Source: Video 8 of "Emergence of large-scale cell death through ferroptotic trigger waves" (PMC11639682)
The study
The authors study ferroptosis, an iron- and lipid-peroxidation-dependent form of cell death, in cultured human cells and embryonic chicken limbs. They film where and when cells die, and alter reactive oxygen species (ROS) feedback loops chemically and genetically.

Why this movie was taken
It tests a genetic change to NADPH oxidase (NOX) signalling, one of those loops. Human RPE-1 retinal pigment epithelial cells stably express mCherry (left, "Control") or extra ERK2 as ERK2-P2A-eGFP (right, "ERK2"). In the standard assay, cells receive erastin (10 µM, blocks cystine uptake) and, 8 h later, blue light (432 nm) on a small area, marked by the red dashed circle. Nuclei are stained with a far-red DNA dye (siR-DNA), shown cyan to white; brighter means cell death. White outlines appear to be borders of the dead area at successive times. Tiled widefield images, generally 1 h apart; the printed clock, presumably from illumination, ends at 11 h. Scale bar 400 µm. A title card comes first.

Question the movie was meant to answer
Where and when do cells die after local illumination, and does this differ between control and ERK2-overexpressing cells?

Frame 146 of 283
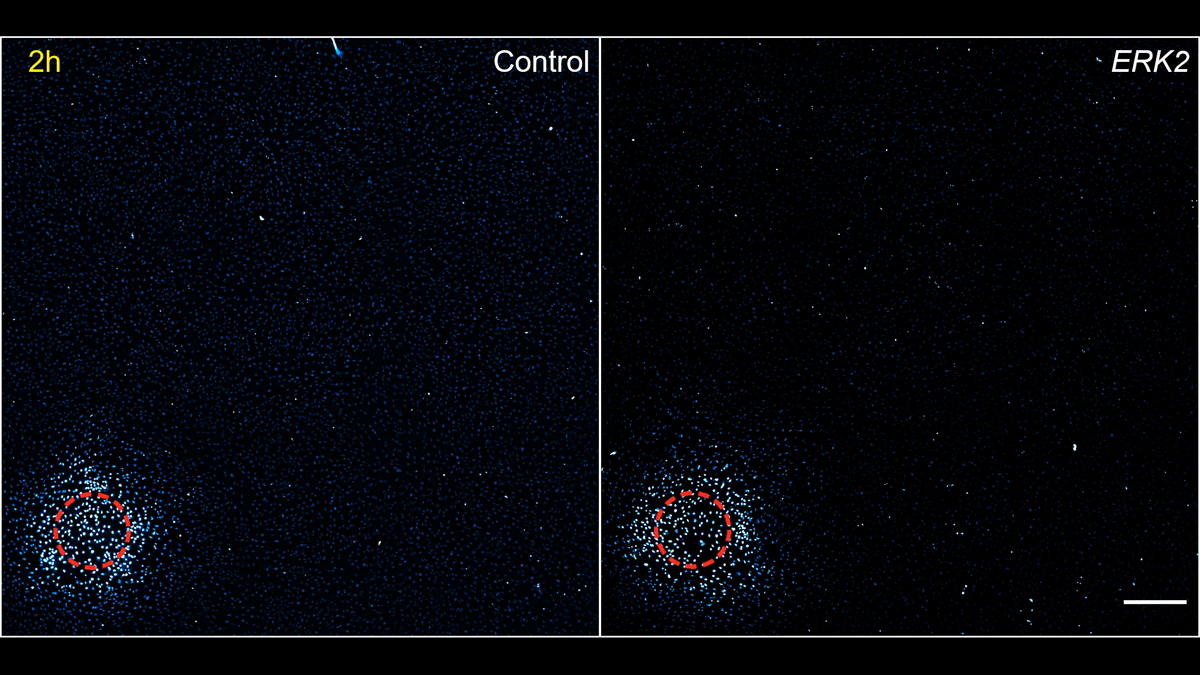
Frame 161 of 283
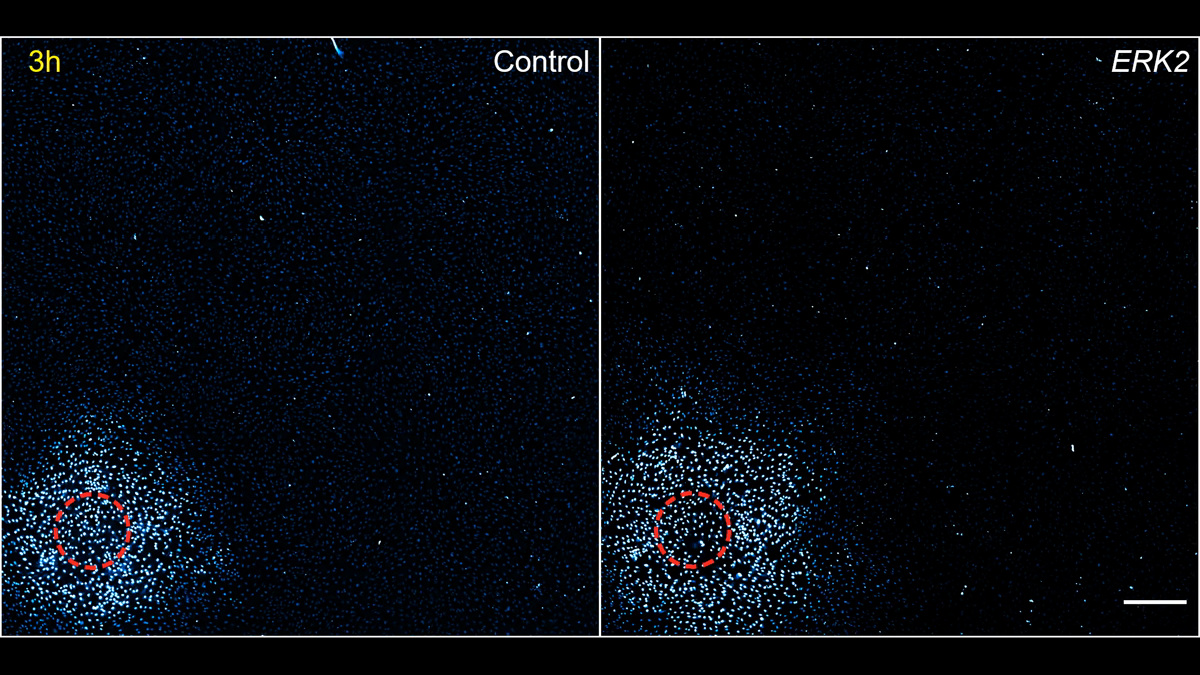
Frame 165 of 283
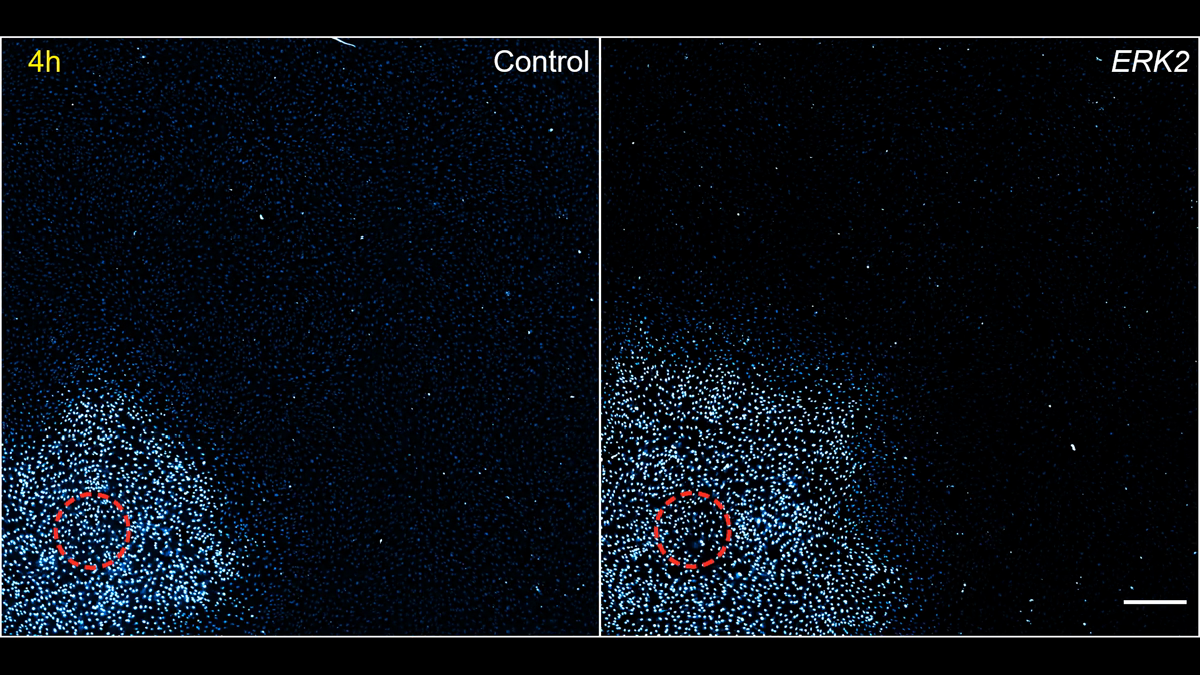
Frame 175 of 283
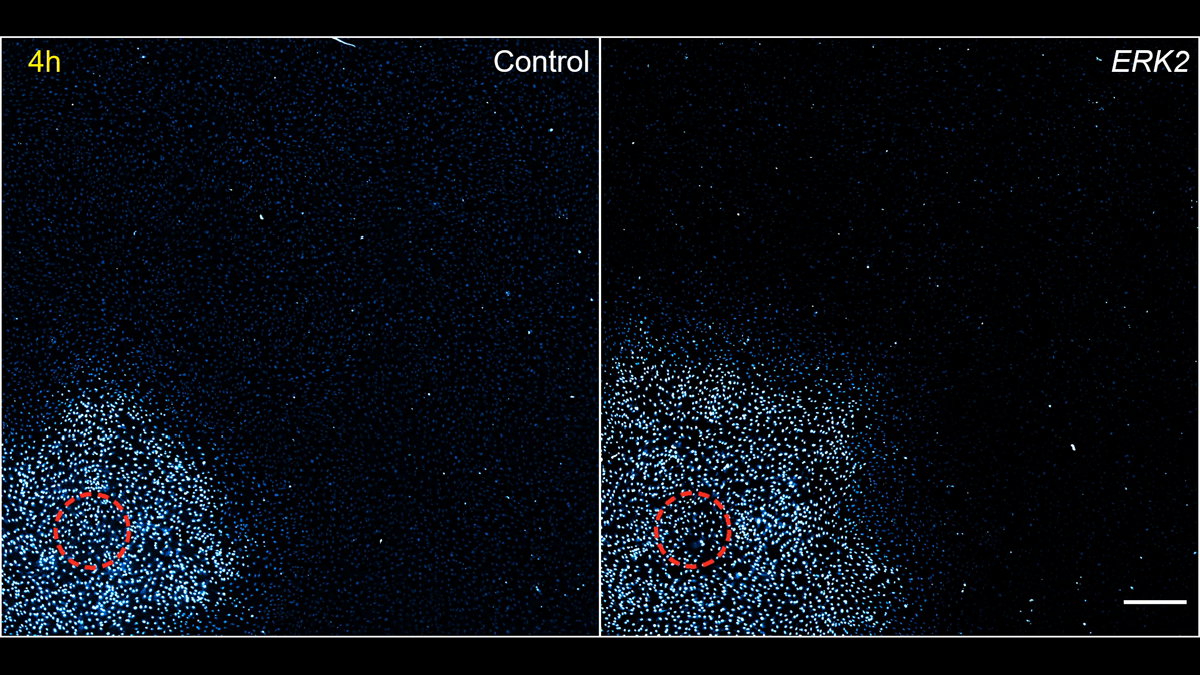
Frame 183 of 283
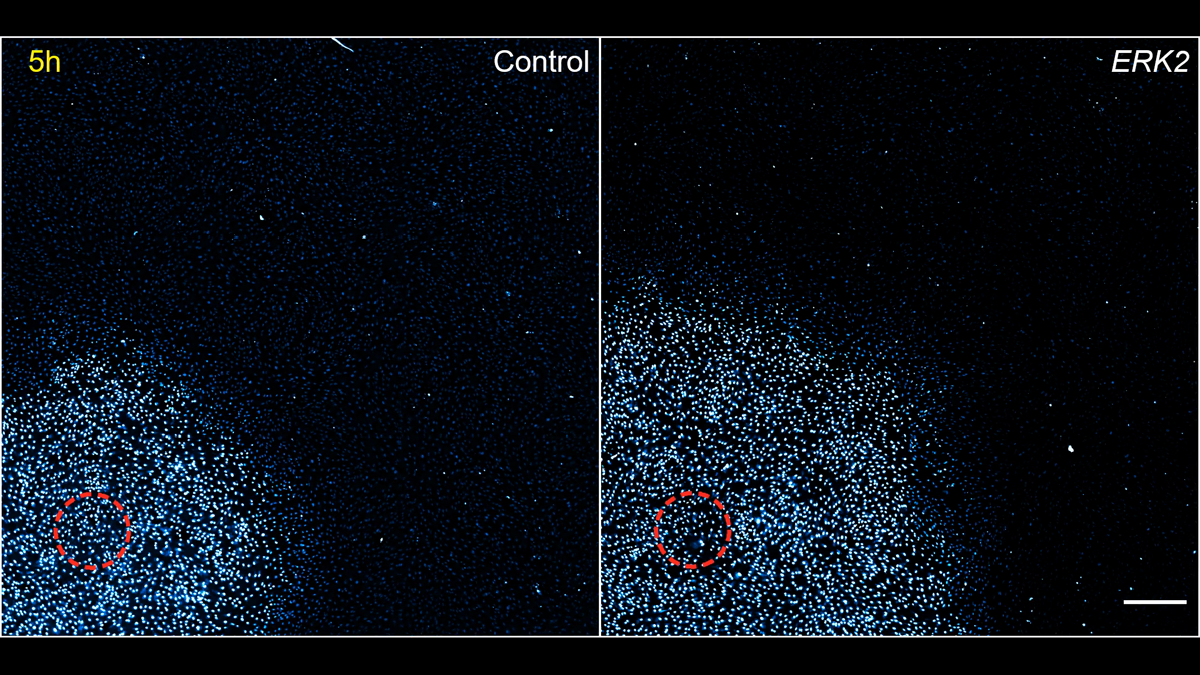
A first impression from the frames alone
ERK2 front is about 1.5 times faster, but its pre-death margin is not visibly wider or narrower. From 2 to 11 h, fronts average about 250 µm/h in controls and 380 µm/h in ERK2 cells, yet both carry a margin of partly raised nuclei a few hundred µm wide. In simple reaction-diffusion waves, a faster local reaction alone raises speed and sharpens the front, while a faster-spreading signal alone raises speed and widens it. An unchanged width would hint that both changed, or that dye uptake rather than the wave sets the margin. It also implies each ERK2 cell spends less time partly bright. This constrains the mechanism beyond 'stronger NOX feedback'.

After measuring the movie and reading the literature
Faster ERK2 death front, margin width unsettled
In one pair of cell sheets, death spread about 1.5 times faster with extra ERK2, but whether the band of half-bright nuclei ahead of it is unchanged depends on how brightness is scaled: about 1.2 to 1.35 times wider after normalisation, equal or slightly narrower at fixed brightness.

The deciding tests could not be run: there is one ERK2 sheet, hourly, display-scaled to 8 bits, with no raw data and no faster imaging.

When ferroptosis sweeps through an RPE-1 sheet, a band of half-bright nuclei runs ahead of the dead region. The first reader saw a faster front with ERK2 but a similar band, and asked whether this constrains mechanism.

The speed holds. Control advances at about 225 µm/h and ERK2 at 339 µm/h, faster in 6 of 6 hours. The paper already gives 4.81 and 6.33 µm/min in Extended Data Fig. 8.

The band is real in both sheets. Nuclei are about 17 µm wide and gaps ahead of the front stay dark, so blur does not make a band of 300 µm or more.

Whether its width is unchanged depends on the ruler. Normalised to live and dead brightness, the reader's own test, ERK2 is wider in 6 of 6 hours: 392-461 against 294-354 µm at the 10% level, and 1.18-1.35-fold at matched dead area. At fixed brightness it is narrower in 6 of 6, 4 of 6 and 4 of 6 hours at three levels, ratios 0.89-0.94. Live ERK2 nuclei are half as bright on screen and their background is clipped, and the file cannot say whether that is display or dye.

Other sheets bear on this weakly. Among three non-ERK2 sheets on 10 µM erastin, the ERK2 width lies within the range, but only because of one wide sheet, Video 6. The 10% and 20% widths did not follow local speed within either sheet; integrated width did.

In Video 6 the wave slowed about threefold after DFO, yet the band stayed at 657-778 µm in 6 of 6 hours measured from 16 to 24 h. This hints that band length is not simply speed times a fixed delay. It is one sheet, the band was already widening, the first two hours after DFO were unresolved, and DFO may delay rupture.

The mechanistic inference is not supported. The rule about front sharpness concerns the ROS switching front; this band spans first dye rise to rupture. The paper's model and erastin data show faster ROS bands that are wider, although its width uses outlines an hour apart.

Verdict: faster front confirmed and published; unchanged width not established; cause untested. Raw images of several sheets per line, taken every few minutes, would settle it.

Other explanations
1. The band really widens in ERK2. For: 6 of 6 hours normalised, ratio 1.18-1.35 at matched area; integrated margin rises with local speed within control (Spearman 0.60, p 0.002) and ERK2 (0.54, p 0.02), on non-independent sectors that include incomplete ones scored as zero. Against: the 10% and 20% widths do not correlate with speed within either sheet (p 0.13-0.75); reversal at fixed brightness. Likelihood 0.5.
2. Width truly unchanged, as the reader proposed. For: fixed-brightness ratios 0.89-0.96. Against: normalised widths, which were the reader's own test. Likelihood 0.15; even then the inference that both spread and reaction changed would not follow, because the band lies ahead of rupture and need not be the ROS switching front (established theory plus inference).
3. Optical blur or haze makes the band. Against: nuclear width ~17 µm, dark gaps ahead of front. Likelihood 0.05.
4. Dye uptake on a fixed time scale sets the band. For: untested directly; integrated width grows with speed. Against: no narrowing after the slowdown in Video 6 in 6 of 6 hours measured at 16-24 h, though DFO may change the delay itself. Likelihood 0.15.
5. Display scaling hides or creates the difference. For: unequal baselines, clipping. Likelihood 0.5 as a contributor.
Likelihoods overlap; 5 can coexist with 1 or 2.

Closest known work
Nearest: PMC11639682 (opened), the source paper: same ERK2 speed result, and speed with ROS-band width against erastin dose. Left as new: measurement of the siR-DNA band in the ERK2 pair, which is inconclusive, and its persistence after DFO in one sheet.
PMC11947162 (opened, selected passages): ferroptosis spreading by membrane contact after light-driven GPX4 loss; no front width in the passages read.
PMC8167089 (not opened, search entry only): calcium rise before bursting in ferroptosis; a possible basis for a pre-rupture stage.
PMC11550295 (not opened, search entry only): theory of front speed and shape.

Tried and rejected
Detected-peak profile misses clipped ERK2 live nuclei; replaced by block maxima. Sector analysis failed in several early sectors. Live cut-off at 560 µm was too near for Video 6; redone with a far baseline. Video 7 after FC: only 15-16 h usable, 437 and 494 µm against 313-416 before, but my speeds (205, 276 µm/h) show no clear acceleration, so it does not test width against speed; 17 h was rejected because a second wave merges. In Video 7, width also drifted up before FC at near-steady speed (328 to 416 µm), which counts against a strict speed-width link. Video 9 placed the ROS band inside the nuclear front, contrary to the image, so its blue-channel profile was rejected, and Video 3 likewise. Checks were script errors. Five searches (27, 28, 34, 35, 36) returned no study of margin width in ferroptotic waves; this is not an exhaustive search.

